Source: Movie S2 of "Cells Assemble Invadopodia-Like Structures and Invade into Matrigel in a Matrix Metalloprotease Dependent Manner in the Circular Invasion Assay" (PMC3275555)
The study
The authors adapt a circular invasion assay. Human MDA-MB-231 breast adenocarcinoma cells are grown on a glass-bottom dish around a silicone stopper. Removing the stopper leaves a cell-free space without wounding the cells; 50% Matrigel is then laid on top and allowed to set, and medium is added. The cells therefore lie between glass and gel. The authors ask how cells behave in this setting and how it compares with other migration and invasion assays.

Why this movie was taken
It is part of the basic description of the assay, looking closely at single cells. No drug or knockdown is mentioned. The images are greyscale transmitted light, with no fluorescent marker. Panel A is the wider field, with the cell-free space to the right; the dashed box marks the area enlarged in panel B. White arrows in B are the authors' pointers. The printed clock runs from 03:30:06 to 17:10:31 (read as h:min:s). The caption says one image every 3 min, but the clock and 411 frames suggest about 2 min. No scale bar is visible.

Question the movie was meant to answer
How do individual cells change shape and move under Matrigel, and does the surrounding matrix change visibly?

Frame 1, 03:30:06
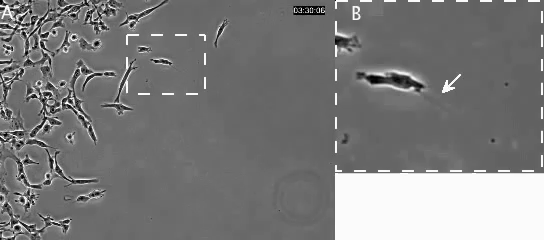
MDA-MB-231 cells are mesenchymal-like breast cancer cells that mostly migrate singly, and here they are sandwiched between glass and Matrigel, a basement-membrane gel rich in laminin and collagen IV. In other work, such cells invade by pushing out actin-driven protrusions, gripping matrix through integrins, pulling with actomyosin, and loosening the gel with proteases such as MT1-MMP. Removing the stopper gave them free space without wounding, so the movie asks how single cells shape themselves to enter it and whether they visibly remodel the gel.

At 3.5 h on the clock, invasion seems to be under way: the population behind is dense but loosely connected, many edge cells are drawn out into spindles, and a few lie alone in the gap. The enlarged cell is slender and polarised along one axis, with blunt, ragged ends and a strong phase halo that suggests a thick body rather than a broad, flat lamella; confinement by gel probably favours this form.

From its gap-facing end a faint line continues into the matrix, at the authors' arrow. It could be a very thin protrusion, matrix pulled into alignment, or a track left by a cell. One frame cannot separate these, nor show which way the cell is moving.

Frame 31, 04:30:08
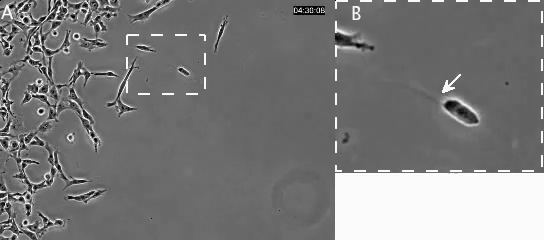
The lone cell is shuttling along one narrow path in the gel. It first moves into the gap by elongation and contraction: it smooths, follows the faint line it faced at 3.5 h, stretches into a long spindle by 03:50, then pulls in its tapered rear between 04:00 and 04:10 while its front forks. Actin-driven protrusion followed by actomyosin retraction would explain this cycle. By 04:20 it has shortened; in the last ten minutes it backs up about one body length, becoming a smooth, short capsule. Its front probably lost grip or met stiffer gel, and polarity switched.

The gel also answers part of my earlier question. Behind the cell the line persists, and by 04:18 it shows as two thin parallel edges about one body width apart, which the cell then re-enters. A thin protrusion alone no longer fits, and a single retraction fibre fits poorly. A channel offering less resistance is likelier, perhaps partly made on an earlier pass, although fibres or residue left along both flanks of the cell could look similar. Whether proteolysis or pushing formed it cannot be seen.

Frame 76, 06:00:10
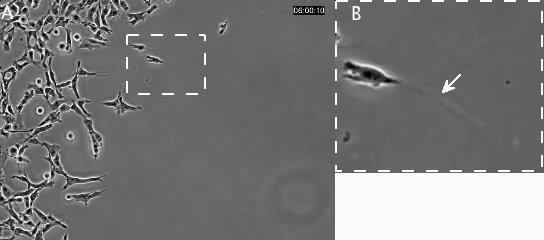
The cell retreats toward the population and leaves a passage in the gel, which is the clearest sign so far of matrix remodelling. Between 04:30 and 05:46 it backs off about two body lengths. It first slides back as a short body, then from about 05:00 extends a long process toward the population, which splits into several fingers by 05:18. By 05:46 its gap-facing end has rounded up, probably through actomyosin contraction after losing grip.

The vacated track stays in place, with two faint parallel edges about as far apart as the cell body is wide. It neither recoils nor shifts as the cell rounds, which argues against a retraction fibre under tension and favours a channel cast around the cell. In other work, MDA-MB-231 cells push lasting channels with densified edges into plastic gels without proteases (PMC6175826), so proteolysis and pushing remain indistinguishable here. By 06:00 the cell extends a tapered tip into the track again, perhaps starting another reversal.

The population edge shows the same thing: a strand withdraws its tip by 05:02 and leaves two parallel lines that are still there at 06:00. Just beyond it, a long process shortens on one of what are probably two touching cells, and the outermost spindle rounds up. Back-and-forth probing and persistent tracks therefore seem common here.

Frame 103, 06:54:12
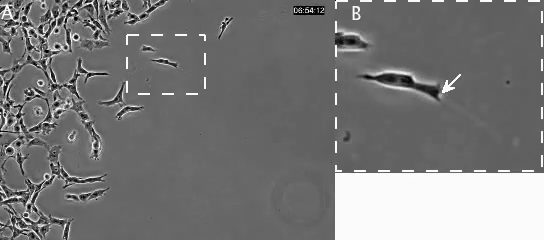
The cell re-invades along its old passage, but only after its first attempt fails. The tip seen at 06:00 is withdrawn by 06:04, and the cell stretches back toward the population. By 06:26 its body is bunched up, with a small knob facing the track. It then becomes a spindle, and by 06:46 a narrow process has run down the existing line. The rear is drawn in by 06:48 and the body moves up, but by 06:54 a tapered tail has grown back toward the population while the front spreads into a small fan at the arrow. Actin-driven extension, renewed adhesion and rear contraction probably drive this sequence, and the cell still holds at both ends.

The return along the same path strengthens the idea that the track guides the cell by offering less resistance, although adhesive residue could also do so. The stretch ahead remains visible, if faint, so the gel change outlasts the cell's absence.

The strand at the population edge repeats this pattern: the two lines ahead of its tip persist until about 06:40, and by 06:54 its process has regrown along them. A neighbour repeatedly forks and reshapes its front. The touching pair below it separates into two cells by 06:28, without any rounding that would suggest division.

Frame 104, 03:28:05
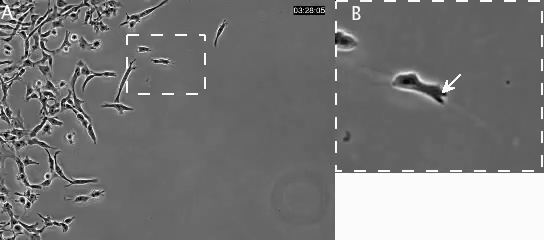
The lead cell suddenly lets go at its rear: about two minutes after 06:54, its long population-facing tail has drawn into a thick, rounded end and the body has moved up behind a front that has barely advanced and now forks at the arrow. A change this abrupt suggests stored actomyosin tension released when the rear adhesions failed, while the front kept its hold; the slower forward growth of earlier frames is more like actin-driven extension.

The gel just vacated by the tail already shows two faint lines, and the old stretch ahead is still visible. Edges on both sides of the vacated stretch fit a channel better than one retraction fibre, though paired fibres are possible.

The wide view and its 03:28 clock belong to an image from before the movie's first frame, so the population cannot be compared here; only the enlarged view continues the sequence.

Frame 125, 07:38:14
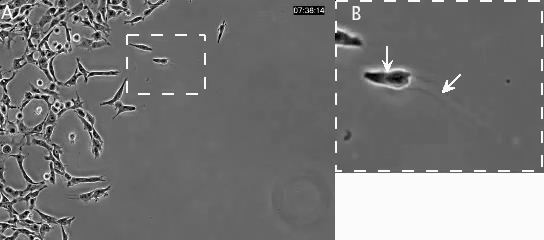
The lead cell is shuttling within a passage it can enter from either end. At 07:02 it sits forked at the gap-side arrow, leaving two faint parallel edges behind it. By 07:16 it has backed into that stretch, led by a narrow tip. It regains some ground, is stretched between both arrows at 07:30, then draws up its gap-facing end and retreats by 07:38. Two protrusive ends probably compete until one grip fails and actomyosin contraction hauls the body toward the other.

The vacated gel again shows paired edges, nearly cell-wide beside the cell and merging into one line farther out. This strengthens the channel reading, though whether proteolysis or pushing made it stays unseen. The neighbour likewise extends a forked front, withdraws it by 07:30 and re-extends.

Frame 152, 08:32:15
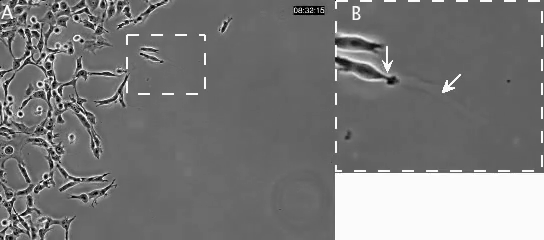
The lead cell backs farther toward the population in two steps, then starts back into its passage. By 07:54 its gap-facing end has drawn up behind a forked population-facing end. It re-extends toward the arrow by 08:02, but this attempt fails: the new front collapses and the cell is blunt and farther back by 08:08. A small knob then forms on the gap-facing end, and by about 08:24 the cell has advanced as a tapered wedge past the upper arrow, its rear drawn in. By 08:32 the body has slid partly back, tethered by a thin neck to a knob still in the passage. The knob probably grips the gel or glass while the opposite end pulls, as expected of competing protrusions.

The vacated gel keeps its two separate edges throughout the retreat, and they do not follow the cell, which further supports a lasting channel.

The neighbour alongside shows the same cycle: it forks forward, bunches its body, withdraws, advances again and elongates into a spindle. The outermost cell also lengthens and shortens, so shuttling is not peculiar to the tracked cell.

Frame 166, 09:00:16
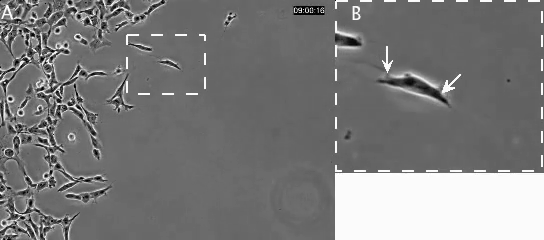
The lead cell wins the tug-of-war of the last note and re-invades by about a body length, in the same inchworm sequence. By 08:36 the knob has lengthened into a thin process meeting one edge of the passage, so the grip I suspected held and the knob became the leading protrusion. The body slides forward by 08:42, and the rear is rounded at the upper arrow by 08:46, probably through actomyosin contraction. Advance then slows: the front passes the lower arrow by 08:56, while the rear sends processes backward, leaving the cell bipolar and perhaps ready to reverse.

The gel again keeps separate lines behind the cell, and the rear processes lie along them, so the channel walls may themselves offer adhesion.

The neighbour does the opposite, rounding and withdrawing by 08:42–08:46, then re-extending by 08:50 along a faint line left in its own vacated gel. Such tracks are therefore not unique to the lead cell.

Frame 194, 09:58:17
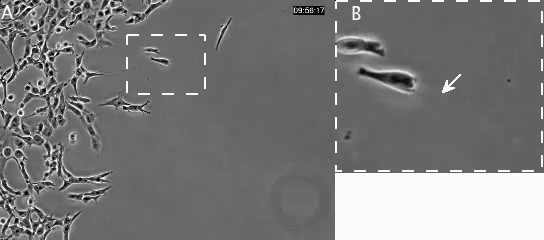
The lead cell's advance stalls, and after about 50 minutes of pulling both ways it reverses. From 09:10 to 09:28 it grips at both ends and lengthens without much net travel: the front becomes a thin process beyond the lower arrow, shortens, then forks, while the rear also extends. It is longest at about 09:36, shortens at both ends within minutes, and re-extends by 09:48, when the population-facing end is broad and ragged and the front only a thin, bent tip. By 09:58 the front has let go and the body has moved back about half a body length, its gap-facing end blunt. Probably the weaker front adhesion failed under actomyosin tension, so the win I called at 09:00 was temporary.

The newly vacated stretch shows at most a very faint trace, so this retreat adds little to the channel reading; the gel may have closed or lie out of focus. At the population edge, however, a strand again withdraws and leaves thin lines where it lay.

The neighbour forks forward by 09:28 and withdraws by 09:38, when the lead cell also shortens, but it advances again by 09:58 as the lead cell retreats. With no constant relation between them, each cell probably sets its own rhythm. The outermost cell lengthens into a long spindle.

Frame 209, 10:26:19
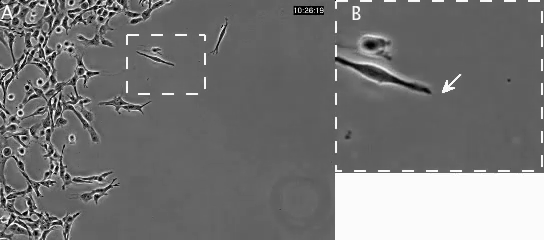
The lead cell halts its retreat and stretches in both directions, becoming a spindle about twice as long. From 10:02 its population-facing end splits and extends while a knob forms on the blunt gap-facing end. By 10:10 that knob has become a process, even as the cell body shifts slightly backward. Two actin-driven ends are probably pulling on one body again. The gap-facing tip nears the arrow by 10:16, shortens by 10:22 and regains that ground by 10:26, so neither end has won.

At 10:02–10:06 a faint line lies ahead of the front, and the process then grows along its course. The stretch vacated earlier had therefore probably not closed completely, which supports guidance by altered gel, although adhesive residue remains possible.

The neighbour moves forward and rounds up behind a forked front, leaving faint lines at its rear. It sends a process back along one by 10:22 and withdraws it by 10:26; the line remains, so it is either a track or a retraction fibre.

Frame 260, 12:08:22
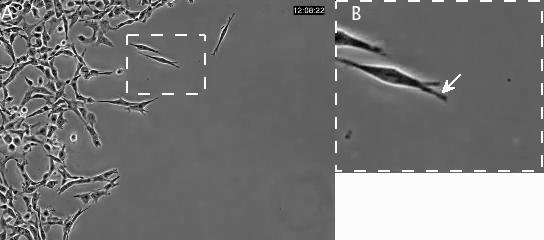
The lead cell settles the two-way pull in favour of the gap, but slowly. Its front retracts by 10:34, leaving a faint line toward the arrow, then extends and shortens once more before regrowing along this course by 11:02. From about 11:18 it repeatedly forks in two directions. By 11:50 one branch has become a long process beyond the arrow, the body has slid forward and the rear has thinned, as expected if the front grip holds while actomyosin pulls up the body. By 12:08 that process has shortened and a second prong again points along the 11:18 direction, so the cell probably keeps testing two routes while the body stays forward.

The neighbour gives the clearest gel evidence here. It rounds into a ball from about 10:50 to 11:18 without dividing, sends out a population-facing process, and retreats by 11:48. Its blunt end leaves an outline about a cell width across that closes at its far tip, like a mould of the end that just left, and the cell fills this space again by 12:08. A closed end favours a pocket in the gel over paired retraction fibres, though its origin is unseen.

The two cells that separated earlier, now together again, link back to the population by about 11:38, forming a multicellular strand. The outermost cell shortens around 10:42 and 11:34, re-elongating each time.

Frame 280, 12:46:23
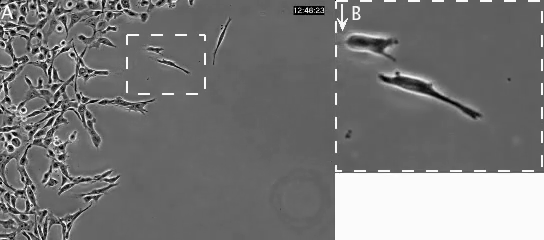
The lead cell commits to one of its two routes and works its way into the gap while its rear repeatedly loses and regains hold. The rear lets go briefly at 12:16 and forks back toward the population by about 12:24. The prong at the arrow lengthens overall, while the other prong vanishes, regrows by 12:34 and is only a small side spur by 12:46, so the winning process probably has the stronger grip. The rear then draws in at 12:34–12:40, extends again within a few minutes, and collapses once more by 12:46, leaving a thick body behind a long thin process. Built-up actomyosin tension released by failing rear adhesions would explain rear losses within a few minutes against slow growth at the front.

The neighbour also advances, drawing in its rear from about 12:38 to become a rounded capsule with a forked front. This coincides with the lead cell's rear losses, though one match could be chance.

The authors' new arrow marks the area just behind the neighbour. Neither vacated stretch shows more than a faint trace, so gel remodelling gains little support here.

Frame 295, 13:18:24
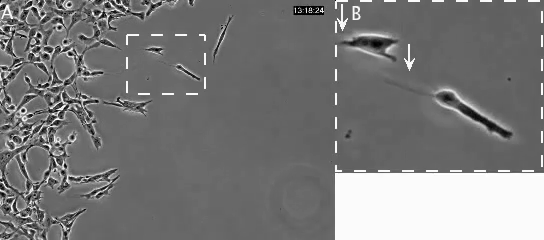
The lead cell keeps its place in the gap by holding with its front while its rear repeatedly lets go and reattaches. The rear re-extends toward the population until about 12:58, making a very long spindle, then collapses into a rounded knob by 13:02. It grows back into most of the same stretch by 13:08 and is drawn in again by 13:14, while the front creeps steadily forward. A stable front adhesion, with actomyosin hauling in a weakly held rear, would explain this. Each loss of the rear lets the body move up, so the cell advances as a ratchet rather than smoothly.

At the new arrow a single thin line joins the withdrawn rear, covering roughly the stretch its process filled at 13:08. The line is narrower than the body and attached to the cell, so a retraction fibre fits as well as a partly closed channel.

The neighbour keeps its forked front while its rear process extends, shortens and regrows. The cells at the strand's tip bunch up and draw away from those behind, staying linked by a thin process.

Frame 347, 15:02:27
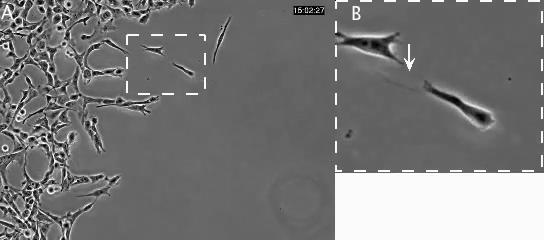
The lead cell pushes to its farthest point in this run, then reverses into its own passage. It draws up its rear by 13:36 and is a short, thick body deeper in the gap by 13:52. From 14:10 the population-facing end sends a tapered process back along the vacated course while the front also extends, so by 14:44 the cell is a long spindle pulled both ways. By 15:02 the front has let go and rounded, and the body has moved back behind a narrow, ragged process. Probably the front adhesion failed under actomyosin tension, so the front hold I called stable at 13:18 was temporary.

Around 13:36–14:10 the vacated gel shows two faint lines converging toward the cell. They stay put as it leaves and returns, which weakens my single retraction-fibre reading and favours a reused channel, though adherent fibres remain possible.

The neighbour keeps its forked front but gains little ground, regrowing its rear process by 15:02. The multicellular strand re-extends, its tip cells closely joined again to those behind.

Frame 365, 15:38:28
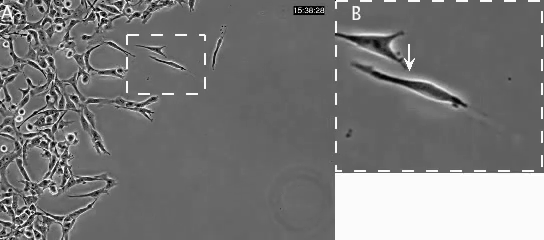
The lead cell continues its retreat toward the population, now led by the process that re-enters its old passage. The population-facing end advances steadily along the course of the faint line seen at 15:02 and passes the arrow by 15:20, while the gap-facing end works in bursts: it grows a knob by 15:08, becomes a thin process by 15:14, shortens, forks at 15:26, then rounds up by 15:32 as the body moves back. Probably the gap-side grip repeatedly re-forms but fails under actomyosin tension, whereas the opposite end holds. By 15:38 the cell is a long spindle and a new tip points into the gap, so reversal remains possible.

Behind it, the vacated gel shows a faint trace that resolves into two separate lines by 15:38. This supports a lasting channel, though adherent fibres remain possible.

The neighbour's forked front barely moves while its rear process lengthens. The outermost cell draws in one end and uncovers several small specks. Some of them already lay beside it hours earlier without moving, so they are probably old residue fixed in the gel or on the glass rather than pieces of a process retracting now; the newest could be either.

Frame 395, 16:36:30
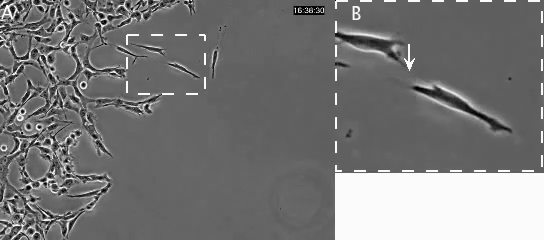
The lead cell completes its retreat, then turns round and re-invades along the same passage. By 15:48 its gap-facing end has collapsed into a smooth, rounded knob at the arrow, probably through actomyosin contraction after grip was lost. The tip that pointed into the gap at 15:38 therefore failed. By 15:58 a blunt process has regrown from that end, and by 16:08 the cell is a long spindle. Its population-facing end draws in by 16:26, re-extends, and draws in again by 16:36, while the body moves past the arrow behind a front that forks slightly, so grip probably shifted to the gap side.

The gel gives good evidence at 15:48: two faint lines lie well ahead of the rounded end, with no clear tether to it, and the new process follows their course. This favours a lasting channel over a taut retraction fibre, though residue left by the cell remains possible.

The neighbour's fork holds, then narrows. Behind it, a spindle cell pulls away from the population edge and enters the area. The outermost cell moves farther from its specks along a faint trail, as other cells here leave tracks. At the lower edge, strands that had approached each other are joined tip to tip by about 16:00, enclosing cell-free gel.

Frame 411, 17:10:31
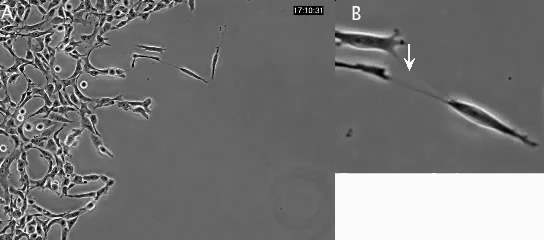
The lead cell continues into the gap, ending the movie about a third of its length farther on, as its front repeatedly grows and shrinks. The front lengthens by 16:44, is blunt at 16:48, forks at 16:54, then extends, shortens and extends again by 17:10, when it comes close to the end of the outermost cell without clearly touching it. The rear stretches back to the arrow at 16:44, then draws in and stays forward. Probably the front regains grip after each failure, while actomyosin hauls in a weaker rear.

A single thin line, darkest where it joins the rear, now trails from the cell. Here a retraction fibre or thin tail fits as well as a narrowed channel, so it adds little to the earlier paired-edge evidence.

The spindle cell from the population has advanced until its forked front reaches this line's far end. It may be about to follow the lead cell's path, by reduced resistance, residue or contact with the tail, but it has not yet entered. The neighbour spreads several prongs without moving forward, so protrusion alone does not ensure invasion.

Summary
MDA-MB-231 cells invade beneath Matrigel as narrow spindles that probably extend by actin-driven protrusion, grip through integrins and haul up the rear by actomyosin contraction. Either end can lead, so cells shuttle. The lead cell entered the gap by 04:10, backed toward the population by 05:46, and returned along the same line by 06:54. Further retreats followed around 07:10–08:10, 09:58 and 15:02–15:48, between advances near 09:00, 12:10–13:20 and 16:28. At 17:10 it lay only about one and a half body lengths beyond its start. Often both ends extended before one withdrew, as expected if two adhesions compete, and rear losses within a few minutes contrasted with slower front growth (06:56, 12:46–13:14). Lead and neighbour fronts showed no steady timing relation. Tracks persisted in vacated gel, beside lone cells and a population strand, and cells repeatedly re-entered them. Most of the population stayed behind as connected strands.

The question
The movie clearly shows how single cells move: they stretch, fork, shorten and reverse along one axis, with little net gain (03:30, 09:58, 13:18, 17:10). It answers the matrix question largely but not fully: something visible and lasting remains where cells have been. Paired edges about one body width apart at 04:18–06:00, 07:16–08:32 and 15:38, a closed-ended outline left by the neighbour at 11:48, and lines ahead of an untethered cell at 15:48 favour channels that cells reuse. Single lines joined to the rear, as at 13:18 and 17:10, fit retraction fibres equally well, and at 09:58 the vacated gel shows almost nothing. Transmitted light cannot separate proteolysis from pushing, compression or residue. Elsewhere, the authors' GM6001 movie shows slower invasion with the metalloprotease inhibitor, whereas other work finds that these cells can push lasting channels into plastic gels without proteases (PMC6175826). Comparison with other assays is not shown here; in the authors' movie on fibronectin the same cell type spreads flat with broad lamellipodia.

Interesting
1. A second cell reaches the lead cell's trailing line by 17:10 with its front aligned to it. Leaders may open paths for followers. I am unsure, because it has not entered and may be touching a tail. Longer imaging with labelled membranes and fluorescent gel, with or without an MMP inhibitor, would test this.

2. The lead cell's reversals often follow two-ended stretching. Polarity may be set by which adhesion fails first; competing protrusions that take turns are described in other migrating cells (PMC12757058). I am fairly sure of the sequence, less of the cause. Paxillin and myosin reporters, traction measurements and local ROCK inhibition would test it.

3. Strands at the lower population edge, separate at 13:18, join tip to tip by about 16:00 and still enclose cell-free gel at 17:10. This could be matrix-driven network formation, as cells pull on gel and each other, or chance contact. I am sure of the loop, unsure of its meaning. Repeats with blocked contractility or without Matrigel would help.

